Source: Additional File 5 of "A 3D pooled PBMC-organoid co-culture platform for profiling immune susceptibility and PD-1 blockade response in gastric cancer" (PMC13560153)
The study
The authors grow organoids from malignant ascites or pleural fluid of patients with peritoneal metastatic gastric cancer and culture them in Matrigel with peripheral blood mononuclear cells (PBMCs) pooled from four healthy donors, to study tumour-immune interactions.

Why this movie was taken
To follow PBMC behaviour in the embedded co-culture, where both cell types sit inside a Matrigel dome. Here the PBMCs were pre-activated with CD3/CD28 Dynabeads for 48 h; a companion movie uses unstimulated PBMCs. Single panel, bright field (grey) merged with fluorescence; red is CellTrace Far Red, the dye used to label PBMCs. The organoid line is not stated, and no clock or scale bar is visible in the frames supplied. Methods give one image every 5 min over 100 min, which fits the roughly 21 distinct frames; the Results text instead mentions 72 h. Operetta CLS imager.

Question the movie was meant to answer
How do pre-activated PBMCs behave in Matrigel around organoids over time, and does their position relative to the organoids change?

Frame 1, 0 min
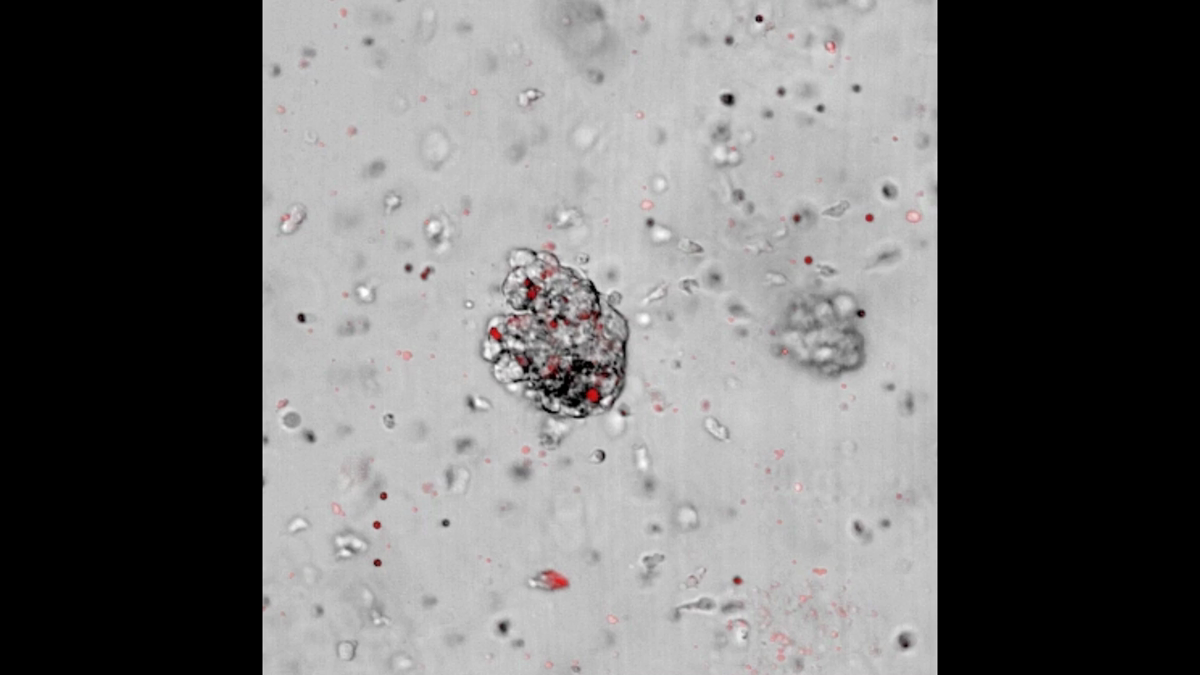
Two living populations share a Matrigel dome here: gastric cancer organoids and pooled donor PBMCs, mostly lymphocytes with some monocytes. CD3/CD28 beads mimic antigen-receptor and costimulatory signals. Activated T cells are known to enlarge, polarise and crawl, squeezing through matrix pores by actomyosin-driven shape change. The movie asks whether such cells roam, and whether they approach, contact or enter the tumour.

At the start, the tumour cells of the central organoid hold together as a compact, lobed mass with rounded cells bulging at its edge and a dense, dark interior, perhaps packed or dying cells; a second organoid lies out of focus nearby. Many single cells in the gel, especially between the two organoids, are already elongated or teardrop-shaped, suggesting front-rear polarity, though one frame cannot prove movement. Most carry little visible CellTrace. Division could have diluted it if labelling preceded activation, but pale cells are weakly labelled in the unstimulated companion culture too, so uneven labelling is at least as likely, and the dye under-reports PBMCs. Some of the small, uniform dark spheres may be leftover Dynabeads, but a few similar ones occur in the companion culture, so dead cells or debris are possible.

CellTrace spots overlie the organoid, a few of them bright and compact. They could be PBMCs inside it, PBMCs above or below it, or dye-laden debris, so infiltration is not yet established. The scattered granular signal away from the organoids looks more like cell fragments than intact cells.

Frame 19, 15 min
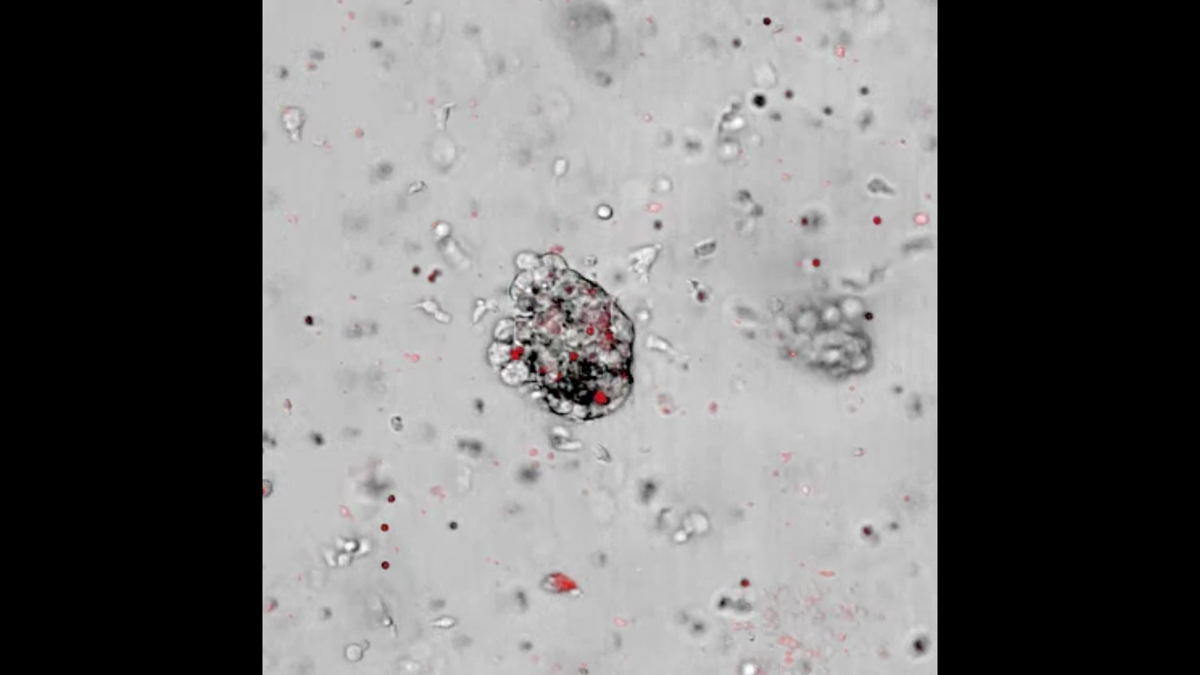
The pre-activated PBMCs are actively crawling: the polarity suspected at the start is now confirmed as motility. Most dark spheres keep their mutual spacing, so the gel is stable, yet many pale cells reshape and relocate between consecutive images. The clearest probable track runs toward the tumour: a spindle in the gel between the organoids covers slightly more than a body length every 5 min, and by 15 min its front is just short of the central organoid's flank. One such approach does not establish attraction. Near the upper shoulder, another probable cell passes from a dumbbell through a spindle to a compact, ruffled form, which suits a lymphocyte forcing itself through a narrow pore and then contracting its rear. One larger dark sphere shifts about two of its own diameters toward its stationary neighbours, perhaps a bead clump moved by a T cell, or a dark cell itself.

Not every PBMC roams. The brightest CellTrace cell below the organoid keeps its place and labelled outline; only a pale extension changes sides, its own process or a neighbour passing.

Over the organoid, a bright CellTrace body moves about one tumour-cell width inward from the lateral rim in 15 min, while another near the base stays put. This favours a living PBMC among or over the rim cells, at unresolved depth. The tumour mass remains intact.

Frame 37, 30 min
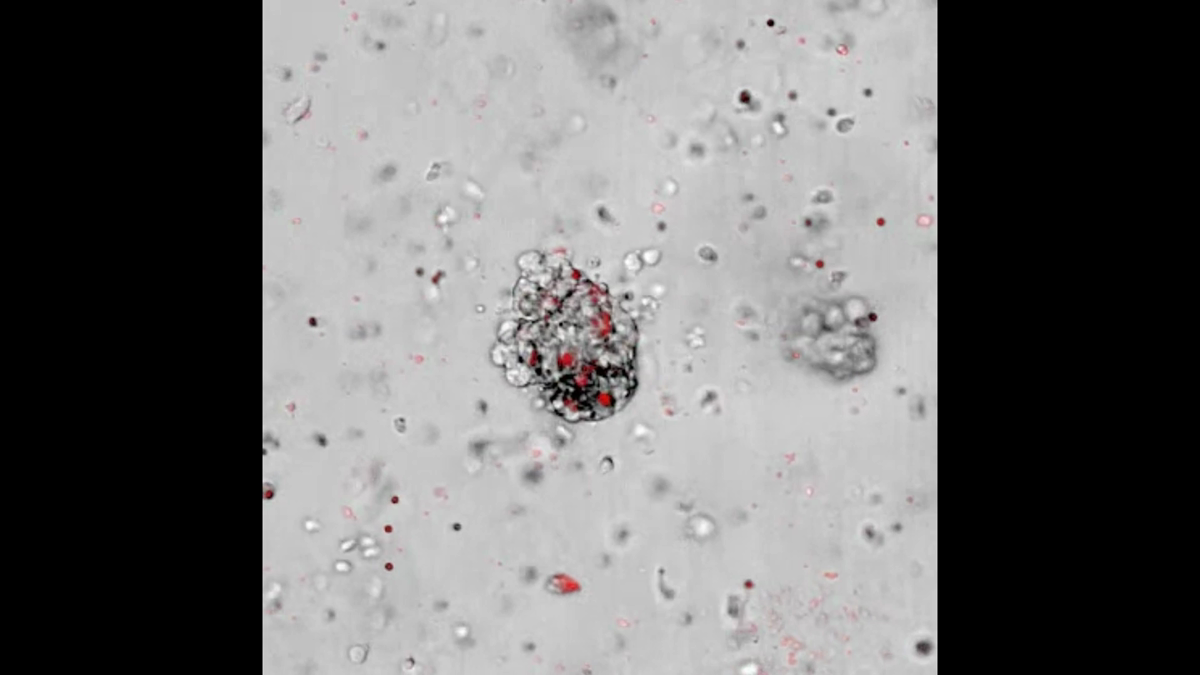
The PBMCs reach both tumours in this interval, and their dye signal over the central one grows. The cell that was crawling toward the flank abuts the central organoid by 20 min and is no longer distinct there by 25. Other cells reach the flank nearer the shoulder as spindles, and lobed or ruffled cells are there by 30 min. A CellTrace-positive cell also appears at the outer edge of the second organoid at 20 min, and what is probably the same cell lies within its outline, beside a rounded rim cell, by 30. It may have slipped between tumour cells or crossed over them.

Over the central organoid, the area of CellTrace signal rises by about 60% while it stays level in the surrounding gel. Spots gather and spread within minutes and the bright one near the base holds still. This is probably PBMCs moving on, within or into focus over the organoid; entry remains unproven.

Just off the shoulder, a spread cell rounds up within 5 min, then becomes two bodies that stay side by side. Cytokinesis fits two days after CD3/CD28 stimulation, but mitotic rounding usually lasts longer, and two neighbours rounding up could look the same. In the upper gel, the mobile dark sphere reverses back to near its starting place, with CellTrace on it, so it is more likely held by a cell, or is one, than carried on a journey. There is no clear sign of killing.

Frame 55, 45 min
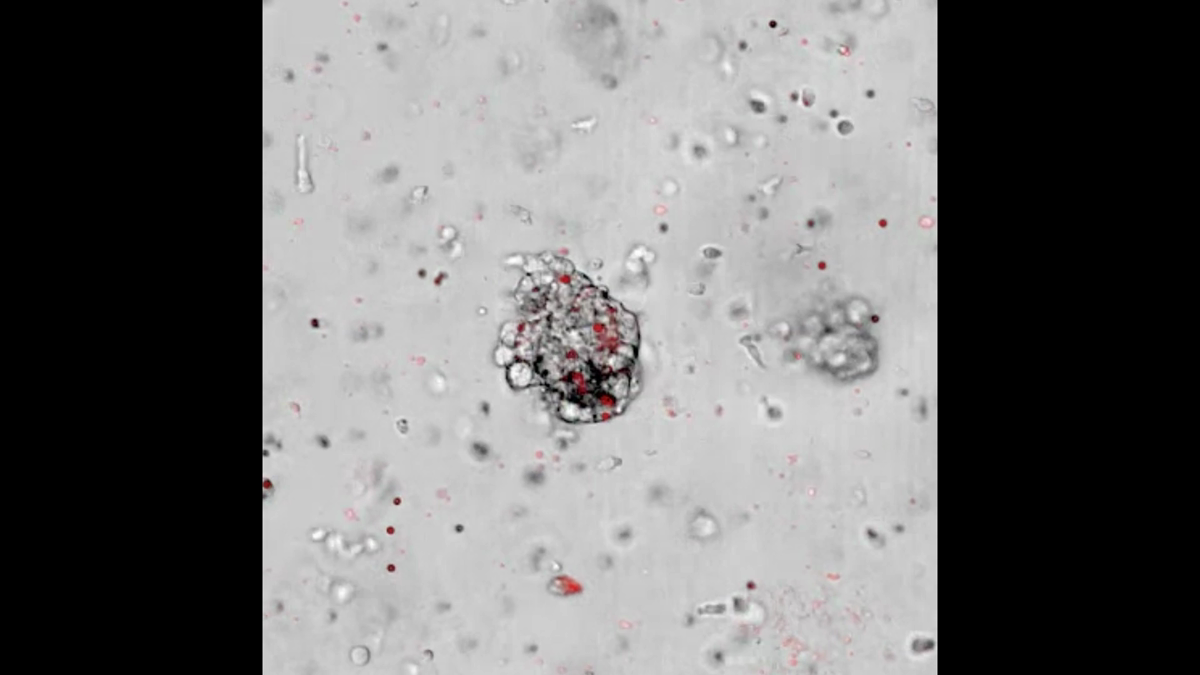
The PBMCs continue stop-and-go crawling, and their contact with the tumour edge is becoming clearer. In the gel to the upper left, one cell rounds up, then becomes lobed, and by 45 min draws into a long body whose bulbous end leads and whose narrow part trails. This fits a flexible cell threading the matrix, with the leading bulky part probably holding the nucleus. Just below the organoid, another cell stays compact for most of the interval, then elongates in place.

At the central organoid's upper shoulder, a tapered cell projects from the previously rounded rim at 40 and 45 min, after a pale body appeared close by at 35. An angular profile on the opposite flank gives way to a smooth outer layer. Both may be PBMCs spreading on the tumour, although reshaping rim cells could look similar. In the second organoid, the CellTrace-positive cell is a bright crescent against a rim cell at 40 min and only a faint spot by 45, so it has probably moved out of focus or left.

The suspected daughters remain together as an irregular, lobed body, leaving division unresolved. CellTrace spots keep rearranging over the central organoid while the one near its base persists. The tumour remains cohesive, so contact has not produced visible destruction.

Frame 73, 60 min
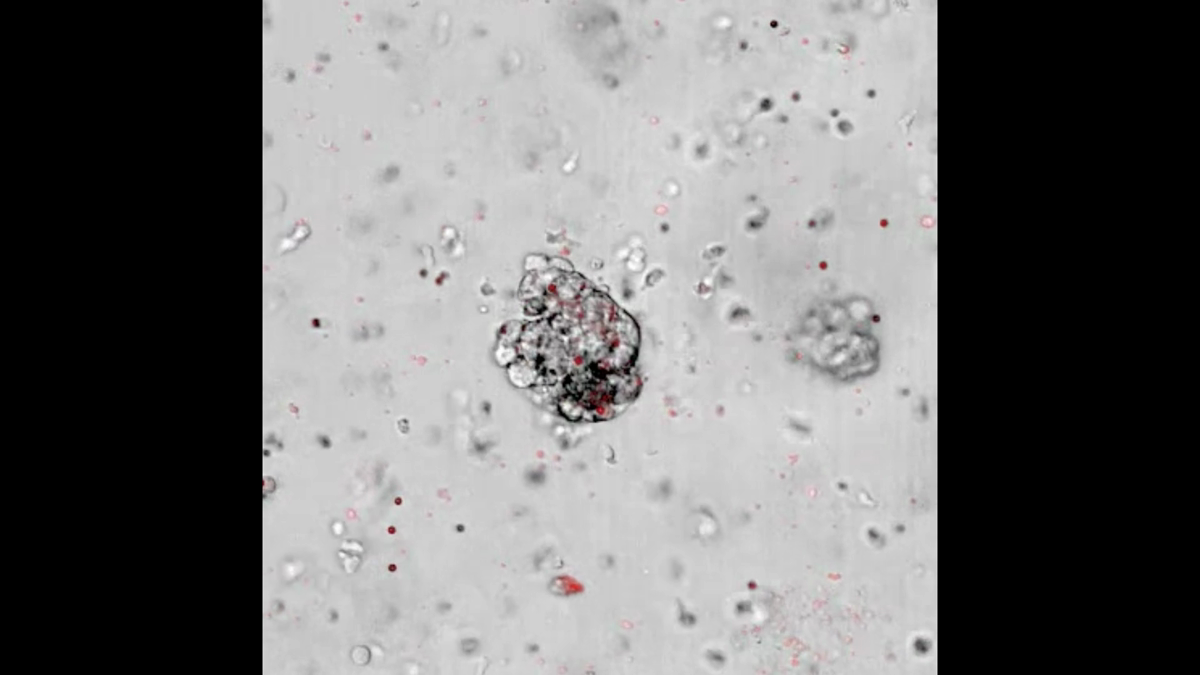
The PBMCs touch the tumour, or pass close to it, and move on within minutes, so their contact looks like brief sampling rather than stable adhesion. The tapered cell at the organoid's upper shoulder is gone by 50 min and the rim beneath is rounded again, making a visiting PBMC more likely than a reshaped tumour cell. On the opposite shoulder, a rod-shaped cell lies close at 55 min, then is ovoid and farther out. Above the organoid, a spindle nears the tip, branches, then becomes ragged and lingers, perhaps probing or snagged in matrix.

In the lower gel, a loose chain of rounded cells draws into a compact cluster; activated T cells often aggregate through integrin adhesion. The suspected daughters now show about three lobes, so a small cluster fits better than one division.

The CellTrace signal over the organoid falls to about half its 45 min area by 60 min, with no such fall in the surrounding gel, so labelled cells have probably left or gone out of focus. The bright spot near the base has shrunk and rearranged, so my "persistent" spot was not fixed. On the lateral rim, a spot that lay just inside the bulging cells at 55 min is probably the one at their outer edge at 60, as if a cell were heading outward. The tumour mass stays cohesive.

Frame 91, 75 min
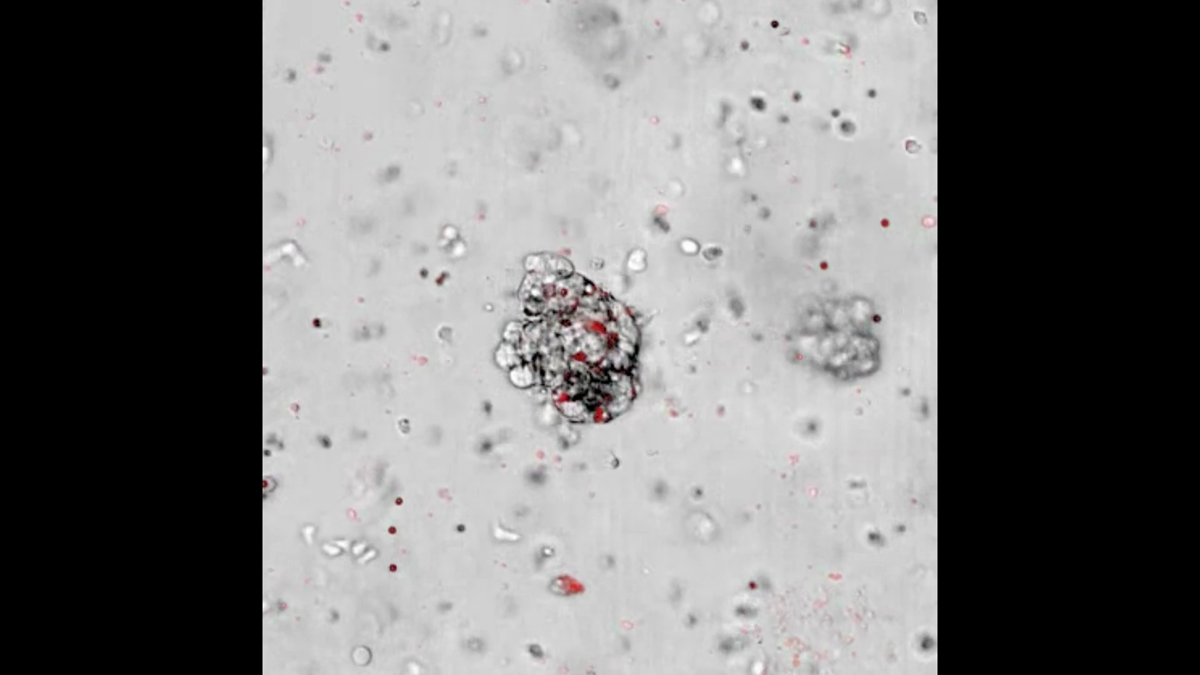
A labelled PBMC probably leaves the tumour here while others come and go at its edge. The CellTrace spot seen at the lateral rim's outer edge is replaced at 65 min by a small labelled cell just outside, still joined to the rim by a thin strand; by 70 it is gone. A retracting rear would look like this, although an arriving cell that had just touched cannot be excluded.

On the flank facing the second organoid, elongated cells lie off the margin at 65 min, and a ragged, beaded body is nearer at 70. By 75 only thin processes jut from the rim, with CellTrace just inside. This could be the trailing end of an entering cell, but a cell crossing above or below would look alike. At the upper shoulder, a spindle reaches the rim at 70 min directly over a CellTrace spot and is gone by 75, another brief contact.

CellTrace over the organoid recovers by about half from its 60 min low and looks more compact, so labelled cells are probably gathering there or moving into focus; depth stays unresolved.

The three-lobed group off the shoulder is reduced to one heart-shaped cell, and one member appears to settle beside an ovoid cell farther out. Daughters can separate too, so this does not decide between division and temporary neighbours. The lower-gel cluster has also loosened into separate bodies. The tumour remains cohesive.

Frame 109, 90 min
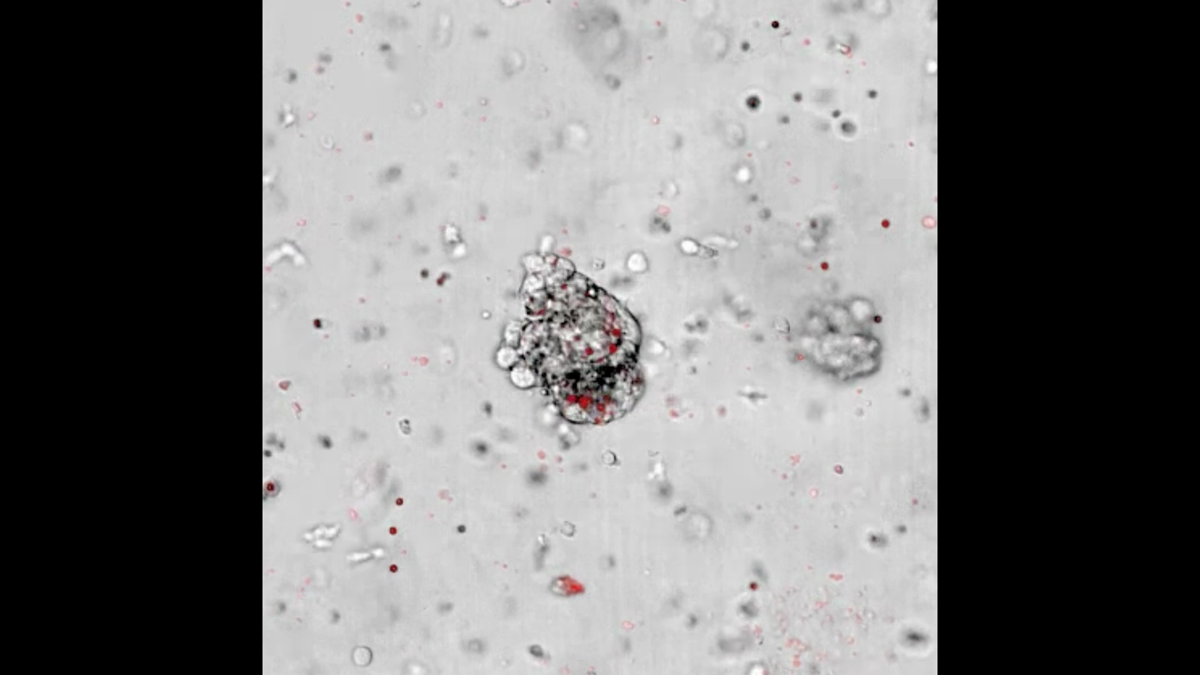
The PBMCs are still migrating, and the clearest one crawls away from the central organoid, so proximity does not commit it to the tumour. Between the organoids, what is probably a single cell goes from spindle to forked, then teardrop, then spindle with a side projection, advancing about one body length per 5 min at its fastest. The forked phase may be a cell testing two matrix paths before retracting one. Near the upper flank, another elongated cell probably slips past two nearly stationary ovoid cells, showing that motile and arrested cells share the same gel.

Contact still turns over: the flank processes shrink by 80 min and the rim is smooth by 90, which could mean entry, departure or a change of depth. By then, pale cells lie at the organoid's tip and flank, and another beside the second organoid.

CellTrace patches break into compact spots that shift along the inner flank and gather near the base. They stay within the tumour outline, which favours association with the organoid but does not prove infiltration. The tumour remains cohesive.

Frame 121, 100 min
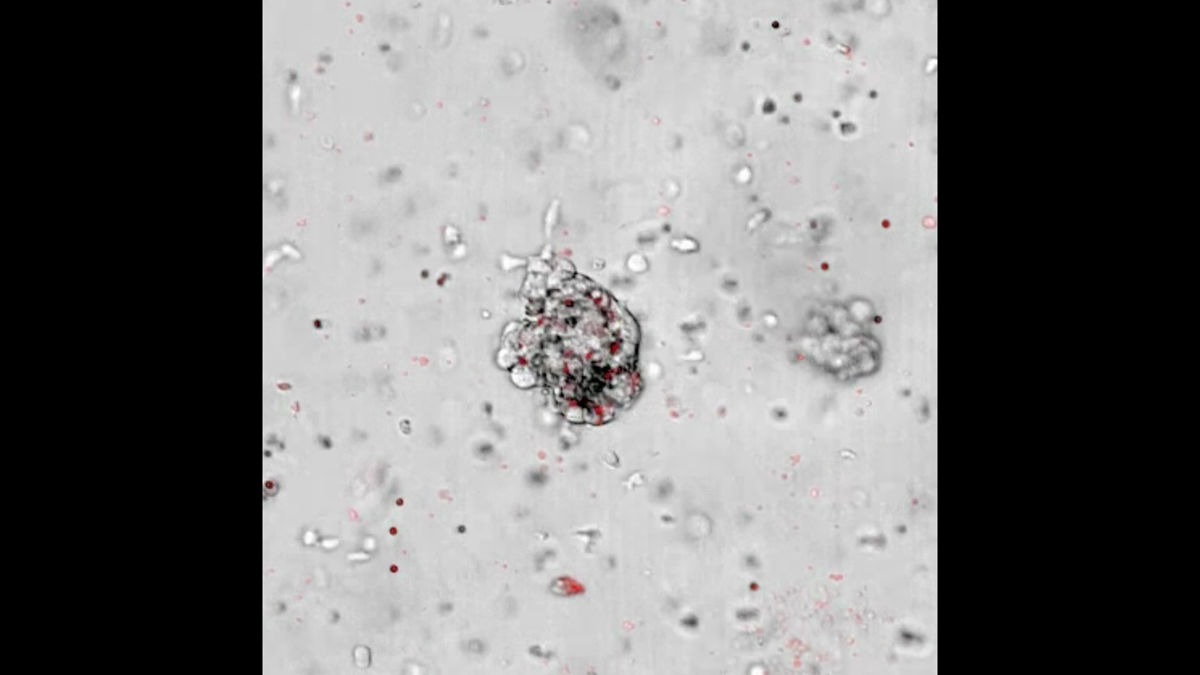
The PBMCs are still exchanging contacts with the tumour, now mainly at its tip. Between 90 and 95 min, the short pale body there becomes a long spindle pointing away, joined to the rim by a thin tail, while a flared cell projects from the adjacent side. The spindle could be a PBMC pulling free, its rear still attached, or one working its way in. Arrest is also reversible or at least not permanent in view: of the two ovoid cells that sat side by side off the upper flank, the grey one that had held its place since early in the movie is gone by 95 min. The 100 min image repeats 95, so its stillness is not evidence of arrest.

CellTrace spots scatter from the base and inner flank across much of the organoid by 95 min, so the gathering I described at the base was temporary. The labelled area over the organoid ends no larger than it began, which argues against net accumulation of labelled cells in this plane. The organoid's dark interior shifts too, consistent with moving PBMCs, although a focus change could contribute.

Overall, many pre-activated PBMCs roam and reposition around the tumour, while some stay put, such as the bright cell below. Infiltration is not proven. The tumour remains cohesive, but 100 min may be too short to reveal killing.

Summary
Activated lymphocytes crawl through a three-dimensional gel by forming a front, squeezing the body through pores and contracting the rear. Here, many PBMCs were already polarised at 0 min and were clearly moving by 15 min, passing between spindle, lobed and rounded forms within minutes while most dark spheres kept their spacing. One cell crossed the gel to the central organoid's flank in 20 min, and others were there by 30, when a labelled cell lay within the second organoid's outline. Probable PBMCs touched the upper shoulder at 40 to 45 min and left by 50. At 65 min a labelled cell lay just outside the lateral rim, joined by a thin strand, probably leaving the tumour. At 75 min thin processes jutted from the flank facing the second organoid; they were gone by 90, when another cell was crawling away. By 95 min a spindle and a flared cell projected from the tip. CellTrace over the tumour rose to a peak near 30 to 35 min, fell to its lowest at 60 and partly recovered, probably as labelled cells moved on, within or through focus. Other cells, including the brightest labelled one, stayed put. The tumour remained cohesive throughout, so contact caused no visible destruction.

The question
The movie answers the question largely. Many pre-activated PBMCs are motile and their positions relative to the organoids change, both toward and away, with no consistent attraction and no lasting accumulation. In the unstimulated companion, the gel is almost still: between successive images, 2 to 4.5% of the field around the organoid changed here, against less than 0.1% there, where only an occasional cell moved. This supports activation as the source of the roaming, with the caution that each condition is one field with a different organoid. Infiltration is plausible, since a CellTrace body moved inward from the rim over the first 20 min and another probably came out at 65, but depth is unresolved and many PBMCs are poorly labelled. There are only 20 distinct images, spanning 95 min at the stated interval. Killing can need many hours of contact in some targets (21 h in one keratinocyte example, PMC4011687), so its absence here says little.

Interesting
First, the brightest CellTrace cell keeps its position and labelled outline throughout while many pale cells roam. It may be dead, arrested or a different cell type. Division is a weak explanation for the pale cells, because tracking dyes of this kind halve at each division (shown for CFSE, PMC6446909), and pale cells in the unstimulated companion are weakly labelled too. Confidence is low, with one clear example; tracking with CD3, CD14 and viability markers would test it.

Second, several pale cells occupy the same lower-gel neighbourhood from the first image to the last, repeatedly bunching (0, 15, 35 to 40 and 60 min) and loosening. Contacts are brief but the group persists, perhaps through adhesion, shared matrix channels or local signals; activated T cells form LFA-1 and ICAM-1 dependent clusters in mouse tumours (PMC6143661). Confidence is moderate for the group, low for the cause; matrix reflectance imaging and LFA-1 or chemokine-receptor blockade could separate these.

Third, a large dark sphere swings back and forth over about two of its own diameters relative to stationary neighbours, with CellTrace at 20 to 40 and 80 min. It may be a bead clump held by a T cell, or a dark cell pacing in a small matrix pocket. Continued bead stimulation could keep a cell tethered and alter its stopping. Confidence is moderate for the movement, low for the identity; compare bead-removed cultures and image calcium in bead-bound cells.

